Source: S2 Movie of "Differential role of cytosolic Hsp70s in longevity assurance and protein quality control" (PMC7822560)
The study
The authors compare the Hsp70 chaperones Ssa1, Ssa2 and Ssa4 in budding yeast (Saccharomyces cerevisiae), asking what each can do in handling misfolded and aggregated proteins and in replicative lifespan.

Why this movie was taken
It shows the ssa1Δ ssa2Δ double mutant, which lacks two major cytosolic Hsp70s, during recovery from heat stress. Companion movies show wild type, the double mutant overproducing Ssa4, and hsp104Δ cells. The cells carry guk1-7-GFP (green), a misfolding protein used as a reporter: bright foci mark aggregated protein, diffuse signal is protein spread through the cell. Cells were heat shocked at 42°C for 30 min, washed, placed on agar pads and imaged at 30°C with a 100x objective. Single green-channel panel; 12 frames, one every 10 min, from 10 to 120 min after the heat shock ended (clock printed in frames). Z-stacks were taken; how they were reduced to this view is not stated. Time-lapse captures were bleach-corrected and aligned. No scale bar.

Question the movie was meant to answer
In cells without Ssa1 and Ssa2, how do the distribution and brightness of guk1-7-GFP behave during recovery from heat shock?

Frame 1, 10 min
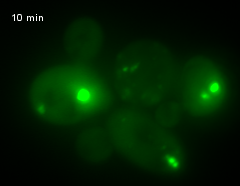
These budding yeast cells have come out of 30 min at 42°C with guk1-7-GFP already packed into aggregates. Guk1-7 is a temperature-sensitive guanylate kinase that loses its fold in the heat, so foci report aggregated protein, while diffuse signal reports dispersed protein that is not necessarily refolded.

In wild-type yeast, cytosolic Hsp70s and their J-protein partners bind misfolded chains and recruit Hsp104 to aggregates. Hsp104 then threads chains out for refolding or degradation. This mutant lacks Ssa1 and Ssa2, which normally supply most of that Hsp70. Ssa3 and Ssa4 remain encoded, and in other studies losing Ssa1 and Ssa2 raises Ssa4 through Hsf1. The movie therefore asks whether the remaining chaperones can clear the aggregates.

At 10 min the load differs between cells. One cell holds a dominant, saturated inclusion plus a weak peripheral focus, two others carry two or more bright foci close together, and a large round cell has only scattered, dim ones. Several smaller cells, some possibly buds, show faint diffuse signal and no clear focus; they may have inherited little aggregate or simply express less reporter. With no pre-shock frame, some of these deposits could predate the heat, since Hsp70-poor cells may aggregate this protein even without stress.

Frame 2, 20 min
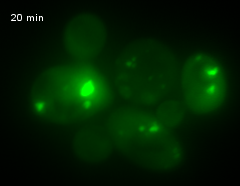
The aggregates persist through this interval and move around the cytoplasm, with no net clearance. In the elongated cell, the bright pair at one end has given way to two dimmer foci near mid-cell, leaving only faint specks behind. Relocation is the simplest reading: in other studies yeast aggregates wander by confined diffusion and can associate with organelles. At 10-min sampling, though, dissolution at one site and assembly at another, or foci shifting in depth, could look the same.

The cell with the dominant inclusion keeps it, now irregular in outline, with a new neighbouring focus and a brighter peripheral one. The cell at the far side of the cluster now has two well-separated deposits and a faint third, its brightest one less intense than before. These changes could reflect fragmentation, continued deposition or both.

The small focus-free cells are growing: the one above the most loaded cell and the smallest one, beside the elongated cell, each enlarge by 10-15% in outline area. Diffuse signal rises slightly in these two but not in the lower small cell. With no foci there to release it, new reporter synthesis in growing cells, inflow from an attached mother or a focus shift is likelier than disaggregation.

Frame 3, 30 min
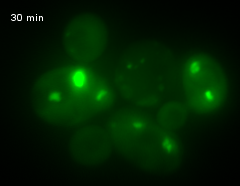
The mutant cells still hold their guk1-7-GFP in aggregates at 30 min. The deposits keep changing place and shape without any clear net loss. In the most loaded cell, the saturated inclusion lies nearer the cell edge and looks like a compact oval. Its narrower halo suggests it has come into better focus, so compaction is not proven. Its two companion deposits are now well apart from it, one deeper in the cell and one elongated near the opposite end, consistent with mobile aggregates that have not merged.

The far-side cell carries two strong deposits toward opposite ends, and the elongated cell again has a lumpy focus near the end where only specks remained at 20 min. That return weakens my simple relocation reading: repeated movement, movement in depth or specks coalescing all fit.

Two faint peripheral specks appear in the previously focus-free small cell above the most loaded one, possibly new deposition or a focus change. Its diffuse signal has also risen again, so fresh reporter may be supplying both pools. Residual chaperones may be remodelling aggregates, but there is no sign yet of effective dispersal.

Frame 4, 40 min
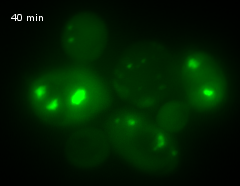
The mutant's aggregates remain mobile and bright at 40 min, so the remaining chaperones are still not clearing them effectively. In the most loaded cell, the saturated inclusion has moved from the edge toward mid-cell, and two bright, irregular companions now sit together at one end, while the opposite end has lost its elongated deposit. That deposit may have crossed the cell, or a fragment may have separated elsewhere; 10-min sampling cannot tell. The three remain unmerged. Diffuse signal around them has risen, which could mean some protein release, but new synthesis or out-of-focus glare fits too.

The small cell above it now shows two clearer peripheral foci, making real deposits likelier than a passing flicker, although focus may explain their brightening. The elongated cell's end deposit is more irregular, with a separate speck nearby, compatible with remodelling.

In the large round cell, the two main dim foci barely move, suggesting they are confined, perhaps in thin cytoplasm around a large vacuole.

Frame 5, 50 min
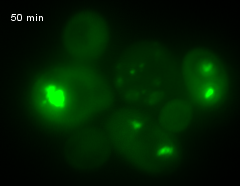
The mutant's largest guk1-7-GFP deposits come together over this interval rather than disperse. In the most loaded cell, the saturated inclusion and its two companions now lie at one end as a single lobed mass with a tiny satellite. The lobes suggest contact without fusion into one rounded body, as expected of solid-like aggregates, though overlap in depth would look the same. Gathering does not depend strongly on the missing chaperones: in another study, ssa1Δ ssa2Δ cells heated at 38°C formed large bright inclusions with no major coalescence defect but slow clearance (PMC9636550). In yeast more generally, the sequestrase Hsp42 promotes such aggregation.

The glow followed the inclusion, leaving the vacated half dimmer, so the earlier diffuse rise was probably mostly glare rather than protein release.

In the elongated cell, the irregular deposit and nearby speck have given way to one bar-shaped deposit, also compatible with coalescence. The far-side cell's two foci lie closer but remain separate.

The small upper cell's two foci are gone, so my case for lasting deposits there weakens: they may have dissolved or left focus.

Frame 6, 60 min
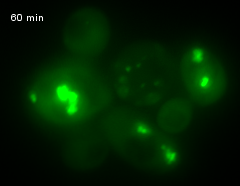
An hour into recovery, the mutant still has its guk1-7-GFP in large, mobile aggregates. In the most loaded cell, the mass has moved back toward mid-cell and opened into a crooked chain of three saturated lobes. The lobed mass at 50 min was therefore probably a cluster or overlap rather than a fused body. Lobes that keep their identity suggest solid-like, loosely attached aggregates. A brighter focus now sits at this cell's far edge; it could be the earlier satellite displaced outward, a detached fragment or a deposit entering focus.

In the elongated cell, the bar has become a lumpy cluster with a speck beside it, and the mid-cell deposit is larger and brighter. The far-side cell's upper focus has also grown and brightened. Continued deposition of new or still-misfolded reporter is possible, though focus and bleach correction affect brightness. A tiny speck is back in the small upper cell, too faint to tell from a focus in another plane. Diffuse signal shows no matching general rise, so effective disaggregation remains unsupported.

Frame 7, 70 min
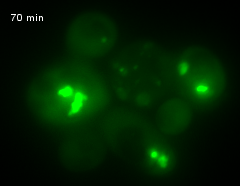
Seventy minutes into recovery, the mutant is still rearranging its guk1-7-GFP aggregates rather than dissolving them. In the most loaded cell, the three-lobed chain has reorganised into a compact deposit and a larger, jagged one with a narrow gap between them. That supports loosely attached, solid-like aggregates, although active fragmentation by residual chaperones could also separate them. The focus at this cell's far edge has gone; it may have joined the jagged mass, left focus or dissolved.

The elongated cell has lost its mid-cell deposit and now holds a bright round focus beside the lumpy one at its end. Migration of the mid-cell deposit fits, but so does growth or refocusing of the earlier speck. In the far-side cell, the lower deposit is larger and brighter while the upper one is dimmer and smoother, so focus may explain part of both changes.

A focus is visible again in the small upper cell, making depth changes or redeposition likelier there than lasting clearance. Diffuse signal shows no general rise.

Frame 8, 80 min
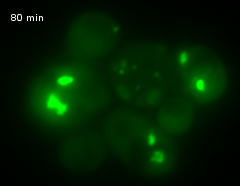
The mutant's guk1-7-GFP aggregates spread apart over this interval but do not clear. In the most loaded cell, the jagged deposit has swung to the outer end while the compact one has shifted mainly sideways, toward the small upper cell, so the gap between them has widened. They therefore behave as separate bodies, even after lying almost in contact. The jagged one is now two lobes joined by a narrow waist, which could be a loose joint between solid-like pieces or the start of a split; rotation could also expose the waist. The glow again follows the deposits and leaves the other half dim, supporting glare over released protein.

In the elongated cell, the round focus has become a short bar nearer mid-cell, while the end deposit looks dimmer and granular. Residual chaperones may be loosening it, but sharper focus could simply resolve a cluster of small aggregates.

The small upper cell still has one focus, now at its edge, suggesting a persistent, mobile deposit. Without a general diffuse rise, rearrangement still explains more than disaggregation.

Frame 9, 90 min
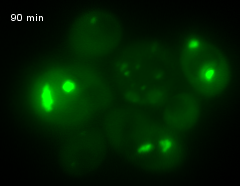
The mutant's aggregates are still reorienting and moving without clearing at 90 min. In the most loaded cell, the waisted deposit now appears as one jagged rod along the outer edge, so the possible split at 80 min has not followed through. Rotation, or two loosely joined pieces lining up, could explain the change. The other deposit looks rounder, but a rod seen end-on would too, so rounding by fusion is not shown.

In the elongated cell, both deposits have shifted and lie side by side. The probable former end deposit is brighter and still lobed, which weakens my suggestion that residual chaperones were loosening it. The small upper cell's focus has moved along its periphery, supporting a persistent, mobile deposit.

Faint specks appear in the previously focus-free lower cell, from slight deposition or a focus change. The loaded cell's diffuse signal looks more even, but its clearer outline points to better focus, so protein release remains unproven.

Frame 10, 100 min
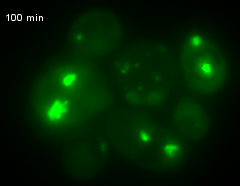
The mutant's aggregates keep turning and moving, still without clearing, 100 min into recovery. In the most loaded cell, the edge-hugging rod now appears as a broad, jagged mass with small projections. An irregular solid-like cluster turning from its narrow side to its broad face would explain this, although newly attached pieces or partial fragmentation could also roughen it. The second deposit, round at 90 min, is elongated again, so it had probably not rounded up by fusion. The two remain separate.

In the elongated cell, the side-by-side deposits have moved apart, one toward mid-cell and the other, still lobed, toward the end, so proximity again did not produce lasting fusion. The small upper cell's focus has travelled further along its periphery and is brighter.

The lower cell's faint specks have given way to a clearer focus at its edge, from coalescence, deposition or focus change. The smallest cell, beside the elongated cell, also shows a faint speck, its first visible one, next to a rounded, dimmer compartment that is probably its vacuole. Diffuse signal shows no general rise that would indicate effective disaggregation.

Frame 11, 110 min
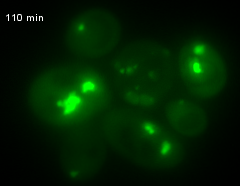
The mutant still carries its guk1-7-GFP as large, mobile aggregates at 110 min, with no sign of net clearance. In the most loaded cell, both saturated deposits have left the outer side, the jagged one for mid-cell and the compact one for the half facing the large round cell, and only a narrow gap separates them. Their broadly shared displacement suggests they are carried by a common cytoplasmic or organelle movement, probably a vacuole or nucleus shifting, rather than each diffusing independently. The jagged mass now bears a dimmer knob on its outer side; it could be a rotated projection, a fragment loosening or a small aggregate attaching.

In the elongated cell, the mid-cell deposit has resolved into at least two joined lobes, while the end deposit looks more compact, a change that reorientation or focus could produce without remodelling. The far-side cell's two deposits have drawn close together without merging.

The lower cell's focus has disappeared from one edge and a similar one lies at the opposite end, so it either crossed the cell or a different deposit came into view. The smallest cell's speck likewise now appears at another edge, and the small upper cell's focus is brighter again, as continued deposition would predict. Diffuse signal does not rise generally, so effective disaggregation without Ssa1 and Ssa2 remains unsupported.

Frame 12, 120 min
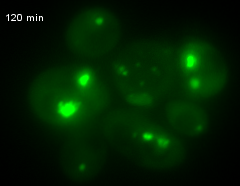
Two hours into recovery, the mutant still holds its guk1-7-GFP in bright, mobile aggregates. In the most loaded cell, the two saturated deposits have moved apart again, which weakens my 110 min idea of a common carrier. The larger mass looks more compact and its knob is no longer distinct, but small projections remain, so rotation is as likely as compaction.

In the elongated cell, the deposits lie closer yet stay distinct. In the far-side cell, the brighter deposit now lies where the dimmer one was and the dimmer one beyond it; they may have circled past each other, or changed brightness through focus.

The small upper cell's focus has moved back along the periphery, so its travel has no fixed direction. The lower cell's focus is brighter and further from the edge, and the smallest cell has a clearer one at its edge, so all three small cells now hold aggregate. In the large round cell, two patches now look like one smooth oval, perhaps reporter in the nucleus or a cytoplasmic pocket, and its small foci near one edge are brighter.

The field's share of signal in bright foci is about 14%, against 9% at 10 min, with no lasting diffuse rise. That fits poor disaggregation without Ssa1 and Ssa2, plus continued deposition that could mask slow clearance.

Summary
In wild-type yeast, Hsp70s and J-proteins recruit Hsp104 to aggregates and help extract misfolded chains. This mutant lacks Ssa1 and Ssa2, so clearing heat-aggregated guk1-7-GFP falls to the remaining chaperones, probably including induced Ssa4. At 10 min, the large cells already held foci, one dominant and saturated, while the small cells showed only diffuse reporter. By 40 min the most loaded cell had three large deposits. These appeared massed together at 50 min, opened into a chain at 60 min, and stood as two jagged bodies at 70 min. From 80 to 120 min the deposits turned, approached and separated, without clear lasting fusion. The elongated and far-side cells likewise kept mobile deposits to the end. Diffuse signal rose briefly in two small cells up to 30 min but never in a sustained way. Meanwhile the small cells enlarged by roughly 50-100% in outline area, so the mutant kept growing despite its aggregates. By 120 min each small cell held a small focus.

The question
Without Ssa1 and Ssa2, guk1-7-GFP stays in bright, mobile aggregates for two hours. The share of the field's signal in bright foci does not fall but rises, from about 9% at 10 min to 14% at 120 min, while diffuse signal stays flat or slightly down. Measured the same way, the wild-type companion movie falls from about 9% to 3% as its diffuse signal rises, the double mutant overproducing Ssa4 falls from about 11% to 5% but keeps some foci, and hsp104Δ stays at 18-20%. The contrast with wild type supports a clearance defect from losing Ssa1 and Ssa2, and Ssa4 overproduction appears to relieve it only in part. A separate study also found bright inclusions and slow guk1-7 clearance in this mutant at 38°C (PMC9636550). The movie answers clearly for distribution, but only partly for brightness and mechanism. Bleach correction leaves total field brightness almost constant, so bulk loss of reporter by degradation would be hidden; saturation and focus limit intensity further, and new deposition could mask slow disaggregation. Each condition is one field of a few cells with no pre-shock frame.

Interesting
1. Growing small cells start without foci and later gain them: the upper one from 30 min, intermittently until 70 min and then brightening; the lower one from 90 min; the smallest from 100 min. Large deposits stay in larger cells. This could mean asymmetric retention plus late deposition of new reporter. I am confident of the growth and the foci, but parentage is uncertain. Test with bud-neck and lineage markers, photoconvertible guk1-7 and cycloheximide.

2. Deposits touch or overlap yet stay jagged and separable (50–70 and 90–120 min), suggesting solid-like, loosely attached aggregates. They move far more between frames than the scattered foci of the hsp104Δ movie, which barely change place. Losing Ssa1 and Ssa2 may therefore leave gathering into large inclusions largely intact while clearance fails. Moderately sure, because projection could mimic contact. Test with fast unsaturated 3D imaging, FRAP and Hsp42 deletion.

3. The large round cell barely grows and keeps many small foci beside smooth patches, and both brighten late while its diffuse signal stays level. It might be an aged or damaged cell with a large vacuole, and the patches might be nucleus or cytoplasmic pockets. This is a guess. Test with bud-scar staining, a viability dye and vacuolar and nuclear markers.

